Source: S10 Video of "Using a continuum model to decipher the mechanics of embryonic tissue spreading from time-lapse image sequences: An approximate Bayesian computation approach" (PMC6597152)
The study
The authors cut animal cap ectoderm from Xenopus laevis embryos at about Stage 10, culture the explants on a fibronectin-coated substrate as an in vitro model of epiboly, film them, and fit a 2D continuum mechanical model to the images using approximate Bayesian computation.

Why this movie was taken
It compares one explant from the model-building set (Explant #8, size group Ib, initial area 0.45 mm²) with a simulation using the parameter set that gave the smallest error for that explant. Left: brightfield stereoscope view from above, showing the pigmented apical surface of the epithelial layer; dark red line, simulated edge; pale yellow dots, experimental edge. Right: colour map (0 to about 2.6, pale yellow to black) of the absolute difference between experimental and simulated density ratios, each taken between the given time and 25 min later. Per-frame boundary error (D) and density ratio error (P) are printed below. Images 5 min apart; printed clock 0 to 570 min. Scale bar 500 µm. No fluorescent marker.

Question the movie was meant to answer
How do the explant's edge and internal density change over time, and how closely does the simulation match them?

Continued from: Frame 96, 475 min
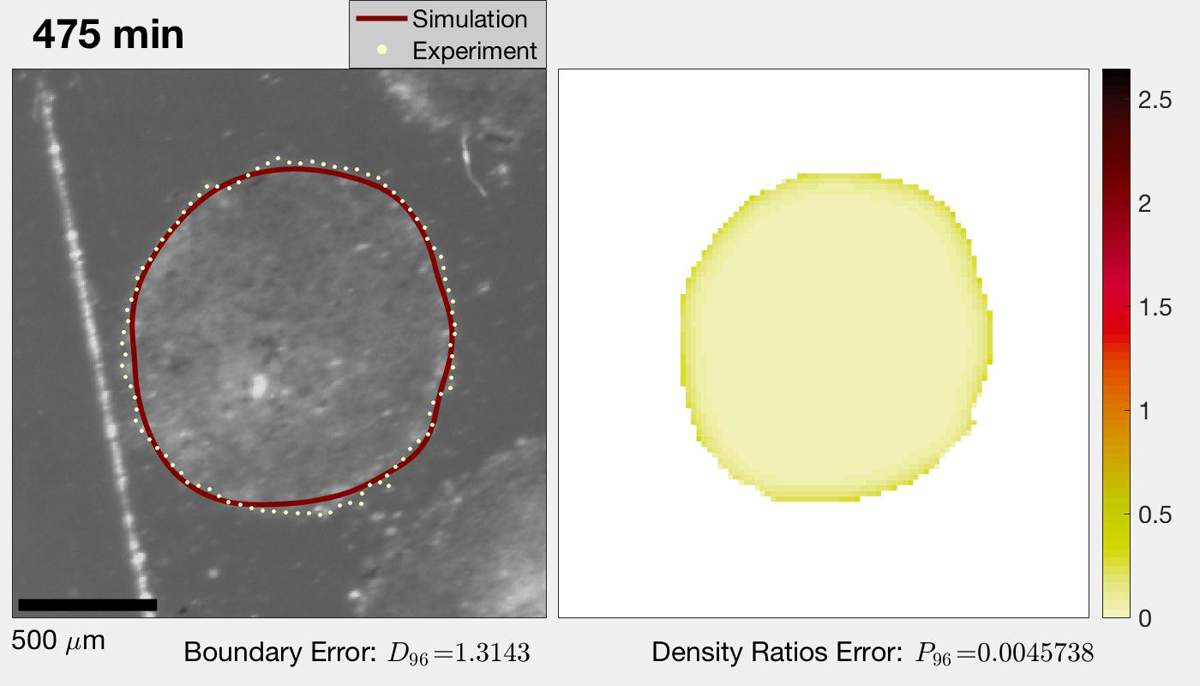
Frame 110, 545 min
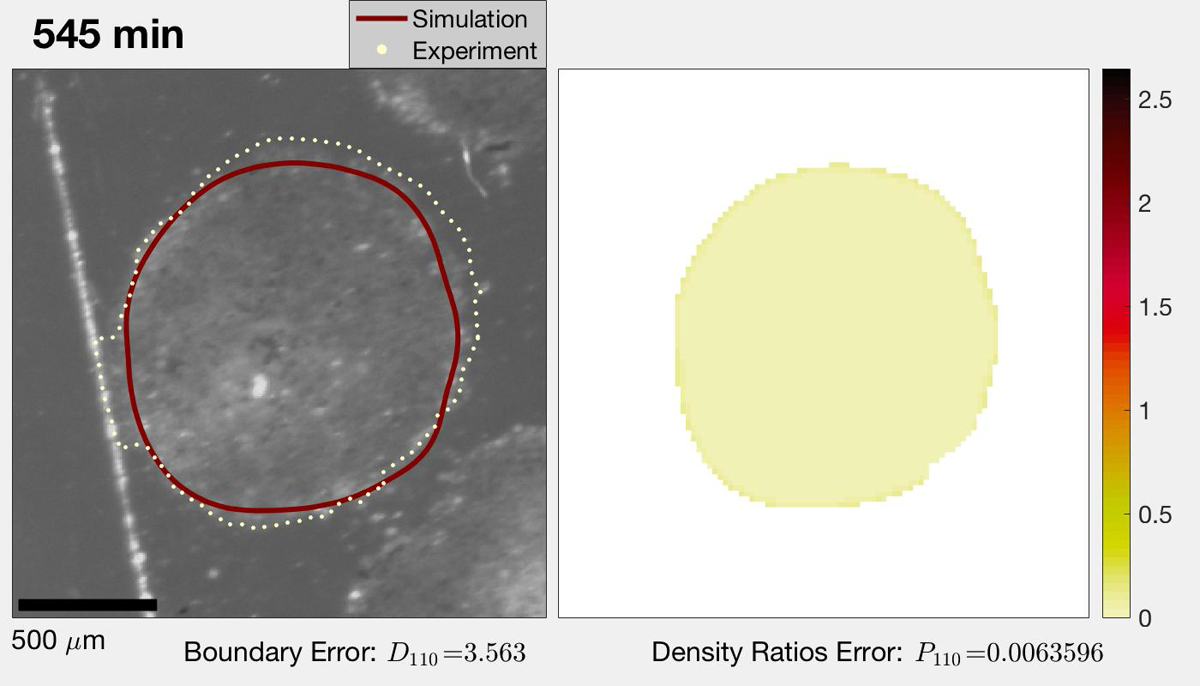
The ectoderm keeps crawling outward as a connected sheet, and its thin edge now comes into the trace. The bottom margin gives the cleaner reading: it advances about 20–35 µm in 70 min, still near 0.3–0.5 µm/min, so traction there has not stalled. Pigment in the outer sheet drifts outward by about 10–30 µm, with no sign of tearing or recoil.

At the left, the trace bends squarely onto the stationary bright line beside the explant, which is a tracing capture rather than a protrusion. Along the top and right, it jumps about 40–60 µm in a single 5 min step, between 530 and 535 min, many times faster than crawling. A faint band brighter than bare substrate already lay outside the old trace there, and the new trace falls near its outer limit. The jump therefore probably picks up a real, thin margin of flattened cells that had spread beyond the thicker tissue, not a burst of movement.

The simulation advances only about 20 µm, so it lags the tissue, and it had probably begun to do so at the top and right before the trace showed it. Boundary error rises from 1.31 to 3.56; captures at the left bright line account for part, and 2.28 to 3.42 comes in the one step. The density error number climbs to 0.0064 with that step even as the mapped rim nearly vanishes, so it does not report worse density inside the tissue; the map largely omits the newly traced strip.

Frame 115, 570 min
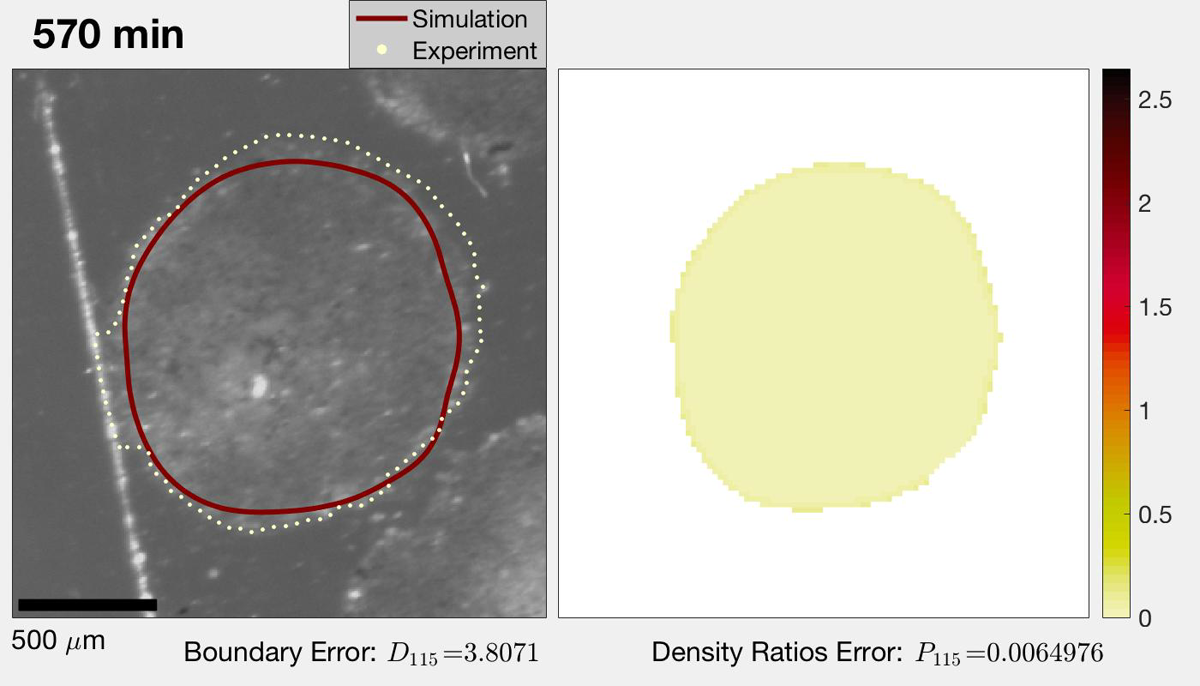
The ectoderm is still spreading at the last frame, with no plateau after 9.5 h. Its traced top, bottom and right edges advance about 10–13 µm in 25 min, near 0.5 µm/min. Margin traction therefore probably still exceeds the sheet's resistance. Outer pigment creeps outward by about 5–15 µm with no tearing or recoil, while the bright patch, which does not belong to the moving tissue, stays put.

The top and right trace holds and creeps outward at the usual pace. At the top the strip between the simulated edge and the trace is now distinctly brighter than bare substrate almost to the dots, which confirms a real, thin margin of flattened cells. The bulge on the bright line at the left remains an artefact.

By the trace, the tissue covers roughly 1.4–1.5 mm², a little over three times its starting area; the simulation reaches about 1.25 mm², gaining only 5–8 µm per side. Boundary error rises from 3.56 to 3.81, so constant parameters probably underpredict late spreading. The density error number barely changes (0.0064 to 0.0065), but the map still largely omits the outer strip, where the mismatch is greatest.

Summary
The explant is embryonic ectoderm released from the embryo and placed on fibronectin. Cells near its margin probably pull outward on the substrate, while junctions and contractility hold the sheet together and resist stretching. In other work, deep cells intercalate radially, so the tissue gains area as it thins [PMC4865533]; here they are out of view.

The tissue began compact, about 0.45 mm², with small cut corners. By 75 min it was spreading and most corners had gone; the last blunt point was absorbed between about 150 and 225 min, leaving a rounded outline. Traced area reached about 0.75 mm² by 225 min and 1.2 mm² by 475 min, with the margin advancing near 0.5 µm/min on average. Pigment paled, dispersed and drifted outward, farther toward the edge, consistent with stretching throughout the sheet. The final trace encloses about 1.4–1.5 mm², including a false bulge on the bright line. The tissue was still spreading at 570 min, without visible tearing or recoil.

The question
Partly answered. The edge result is clear: the ectoderm spreads without a plateau. The simulation takes its lead in the first 15 min and keeps it, mainly on the left and lower left, until about 345 min. It follows closely to about 475 min (boundary error 0.9–1.3) and lags at 570 min (3.81). Three 5 min steps in the trace, at 175–180, 385–390 and 530–535 min, change the error abruptly without matching tissue movement. The first and last probably take in a thin margin missed before, so the early lag is overstated and the late lead began sooner than it appears. Boundary error is 1.61 even at 0 min, where the outlines coincide, so its absolute scale is hard to read.

Density itself is never shown. The map's palest shade spans about 0.04, close to the 3–5% change in 25 min that the growing area implies after the first half hour, so a pale interior shows only that there is no gross mismatch. After the first frame the density error number (0.0038–0.0066) rises and falls with boundary error, even when the mapped rim does the opposite. It therefore seems to report outline mismatch in large part. The fit was also chosen for this explant, so it is not an independent prediction.

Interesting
1. Pigment moves outward through much of the sheet. A dark patch left of centre travels about 105 µm between 225 and 465 min, and its distance from the middle grows by about half, at least as much in proportion as the explant widens. Strain is therefore not confined to the margin. The bright patch stays within about 10 µm for 570 min, so it is probably a reflection or debris. Confidence is high for the outward drift, moderate for how uniform the strain is, because fixed specks mask some movement. Membrane-GFP cell tracking would map it.

2. Spreading keeps its pace while area roughly triples. The sheet may relax stress through intercalation or junction remodelling. Confidence is moderate for the steady pace, low for the mechanism. Laser cuts at successive times, with imaging of labelled deep cells in cross-section, would test this.

3. Neighbouring tissue, probably other explants, expands into view, and at 570 min our explant's lead over the simulation is smallest at the margin facing the lower-right neighbour. Signals or depleted substrate could slow it, but the upper-right margin leads despite a neighbour, so confidence is low. Comparing isolated and paired explants at set distances would test it.

